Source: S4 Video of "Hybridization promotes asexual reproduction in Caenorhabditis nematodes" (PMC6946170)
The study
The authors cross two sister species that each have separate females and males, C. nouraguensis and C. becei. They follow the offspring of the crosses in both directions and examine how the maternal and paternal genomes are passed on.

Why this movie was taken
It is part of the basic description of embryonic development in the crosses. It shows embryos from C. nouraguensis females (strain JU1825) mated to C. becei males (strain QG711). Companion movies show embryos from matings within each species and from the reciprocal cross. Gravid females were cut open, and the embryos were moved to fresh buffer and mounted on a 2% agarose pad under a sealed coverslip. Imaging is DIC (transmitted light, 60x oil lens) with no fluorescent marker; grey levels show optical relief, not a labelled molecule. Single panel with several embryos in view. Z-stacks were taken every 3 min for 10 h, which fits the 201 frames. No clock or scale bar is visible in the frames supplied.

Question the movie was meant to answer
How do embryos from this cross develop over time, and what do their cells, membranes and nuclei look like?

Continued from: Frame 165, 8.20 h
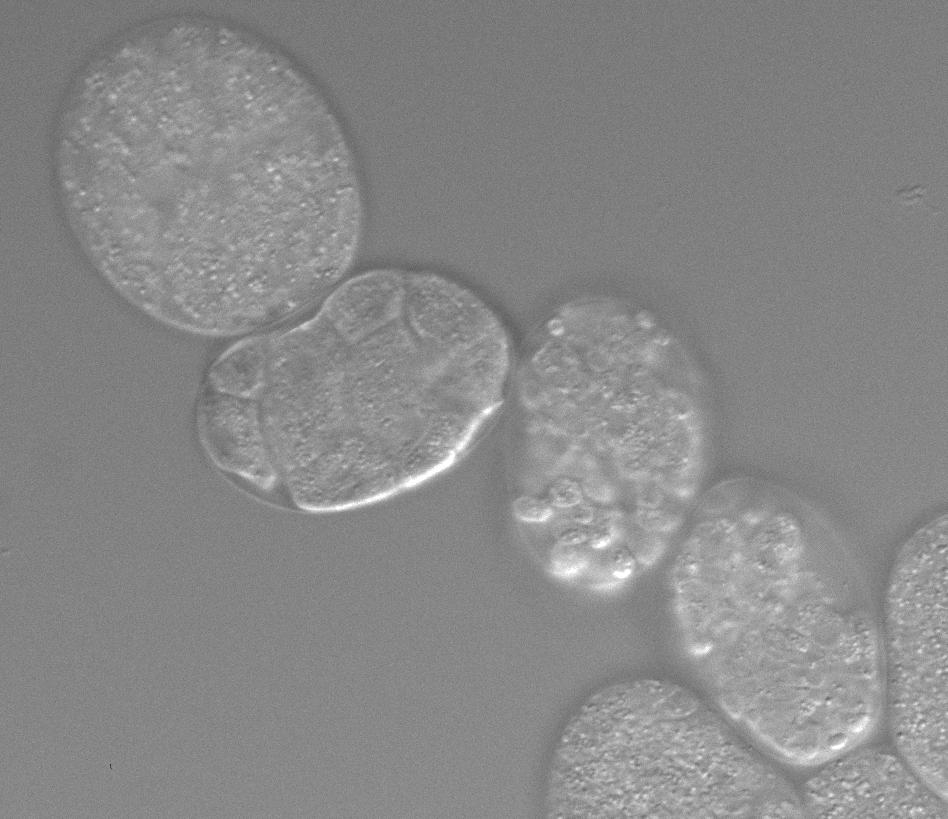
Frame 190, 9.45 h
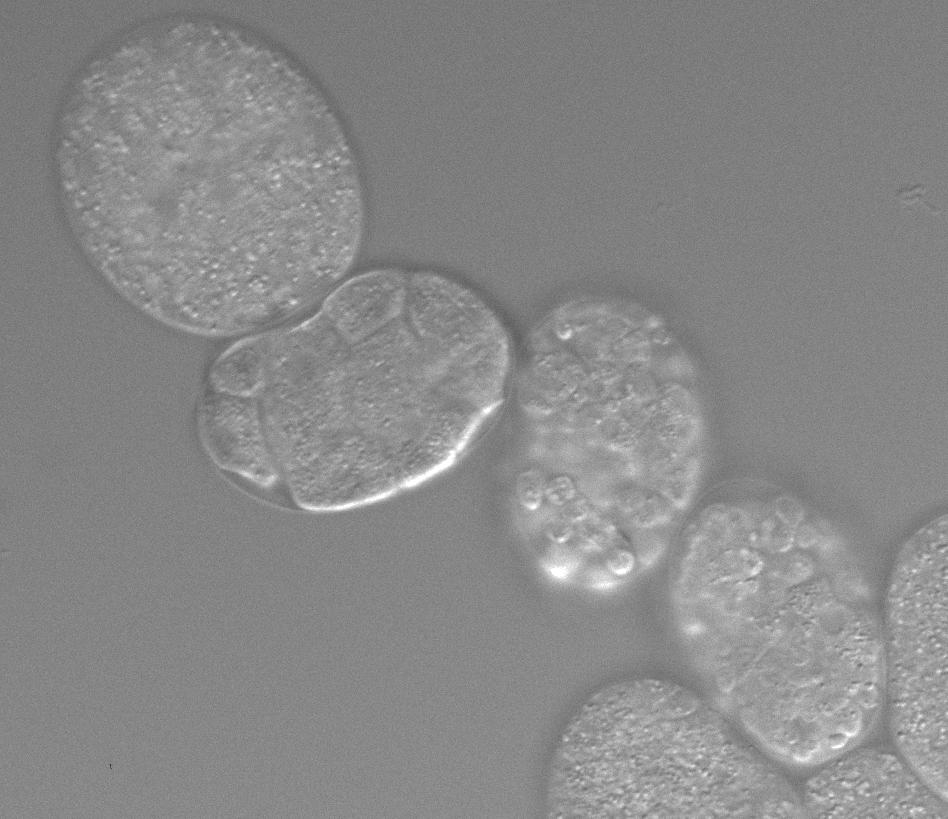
The lower multicellular embryo is spreading back into its envelope, so the loss of compact form in my last note was temporary. Its deep flank notch becomes shallower from about 8.60 h and is mostly filled by 9.05-9.45 h, while the fluid gap narrows. At least some cells are therefore probably still alive and able to move or re-adhere, although swelling could also fill the space. The near-end lobe now resolves into small rounded bodies, some granular, suggesting loosely attached cells or fragments. No elongation or ordered tissue appears, and the small far-tip body persists, consistent with a shed cell or corpse.

In the upper embryo, a cluster of rounded bodies stays at the end beside the lower embryo, shifting only slightly, and the small refractile sphere at its opposite end also remains. This fits lasting disaggregation, with probable cell death, rather than further development.

The oval embryo's borders and cells are essentially unchanged, extending its apparent arrest. The broad embryo still shows no division.

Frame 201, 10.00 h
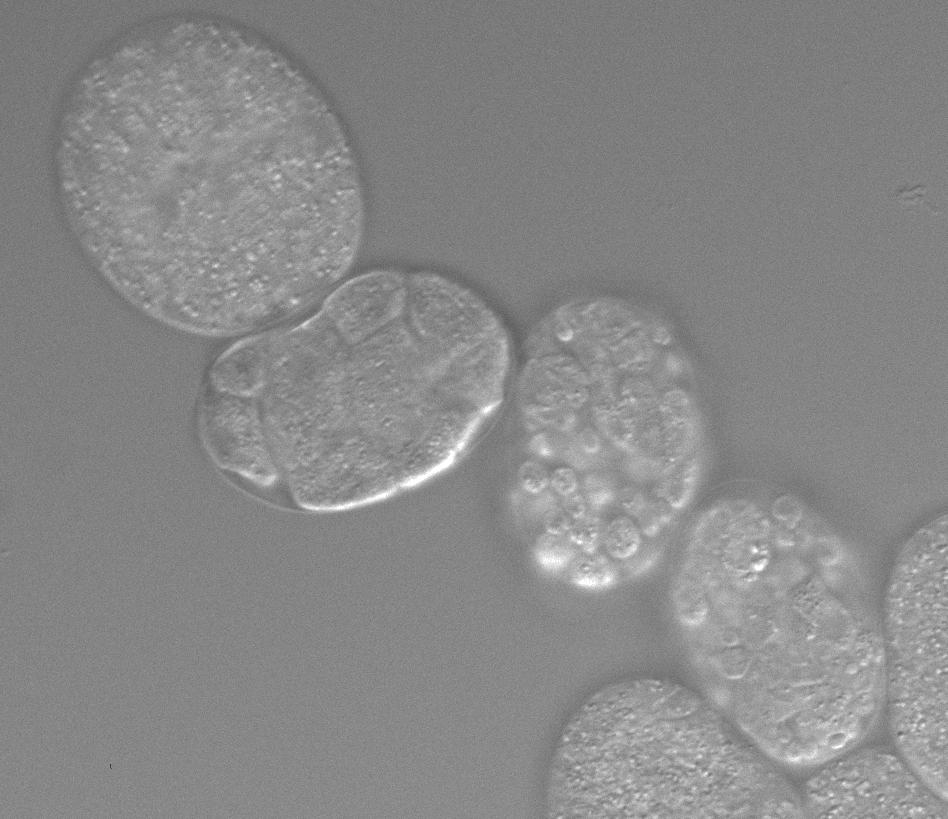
The multicellular embryos end the recording as collections of rounded cells and fragments, with no elongation or ordered tissue after 10 h. In the upper one, two granular balls hold their places on the flank while bodies in the end cluster keep changing outline, and by 10.00 h one is a separate sphere packed with granules. More fluid and smooth globules also show between the interior cells, fitting continued loss of adhesion and probable degeneration, though some may be entering focus.

In the lower embryo, the long interior seam fades by 10.00 h as a rounded outline appears beside it from about 9.70 h. A flank body rounds out, and a near-end cell gathers a refractile cluster, possibly condensed, dying material. The respreading in my last note therefore looks like residual cell activity, not renewed morphogenesis.

The oval embryo keeps its borders, consistent with early arrest despite cellularization. The broad embryo shows no division; its early partition remains unresolved.

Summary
In *Caenorhabditis*, cleavage divides yolky cytoplasm into cells with one nucleus each, and adhesion and cortical tension then shape these cells into a body. In these hybrids, different embryos stop at different points. The two central embryos are multicellular from 0 h. Until about 3 h their surface cells repeatedly round, separate and re-form contacts, much as cells do in cleaving *C. nouraguensis* embryos that go on to develop. The clear departure comes later: within-species embryos are smooth and compact by 3.3 h and folding by 4.65 h, while these stay lobed. From 3.6 h the upper one disaggregates, and uneven spheres and granular fragments stand out at 4.65 h. The lower one smooths one flank by 5.7 h, pulls away from its envelope by 8.2 h and respreads by 9.45 h. Neither elongates, and both end as rounded cells and probable debris at 10.00 h.

In the oval embryo, nuclei and borders become distinct between 0.25 and 2.05 h without a visible division, then its arrangement barely changes, which suggests arrest. The broad embryo shows a diagonal interface from 0.10 h to about 1 h; it fades and is lost among the granules by 1.7 h, with no later division.

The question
The movie largely shows how these embryos fail, but not why. None of the four followed forms ordered tissue or an elongated body within 10 h, as 4.65 and 10.00 h show most clearly. In the companion movies, most embryos from matings within either species have elongated or hatched by then. Embryos of the reciprocal cross stop with many round nuclei and stay packed together for hours, so falling apart is not the only way hybrids fail. Cleavage can still produce many cells here: multiple nuclei and scalloped surfaces are present at 0.00 and 0.75 h, and sharp membranes surround several cells of the oval embryo at 2.05 h. Nuclei are clear early but become hard to distinguish later, while rounded bodies accumulate. Division timing, spindle behaviour and nuclear number per cell remain unresolved, because one plane every 3 min without markers confuses division with focus. Embryos arrested near the one-cell stage also occur within each species after mounting, so the broad embryo and the two granular ones at the field edge are weak evidence of hybrid failure. The movie cannot show parental genome inheritance.

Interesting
1. The broad embryo covers about 1.4 times the projected area of the upper multicellular one and is rounder (length to width 1.17 against 1.48 at 2.45 h), and its early partition disappears (0.10–1.70 h). A leaky or damaged shell could cause swelling and failed cytokinesis; *C. elegans* eggs lacking shell chitin are round and do not divide (PMC5603424). Damage from dissection, flattening or a border leaving the plane are alternatives. Confidence is low to moderate. Test with FM4-64 or osmotic challenge, a membrane marker and in-utero imaging.

2. The oval embryo keeps small bordered cells around a large interior with few visible borders (2.05–10.00 h). The interior could be a large or multinucleate arrested cell. Confidence in arrest is moderate, in multinucleation low. Test with membrane and histone markers, full z-stacks and DNA staining.

3. The lower embryo closes one fluid gap, pulls away elsewhere and respreads (4.65, 5.90, 8.20, 9.45 h). Some cells may stay contractile and adhesive after development has failed, although passive swelling could contribute. Confidence is moderate for the shape change, low for the cause. Test with cadherin and myosin reporters, myosin inhibition and death markers.

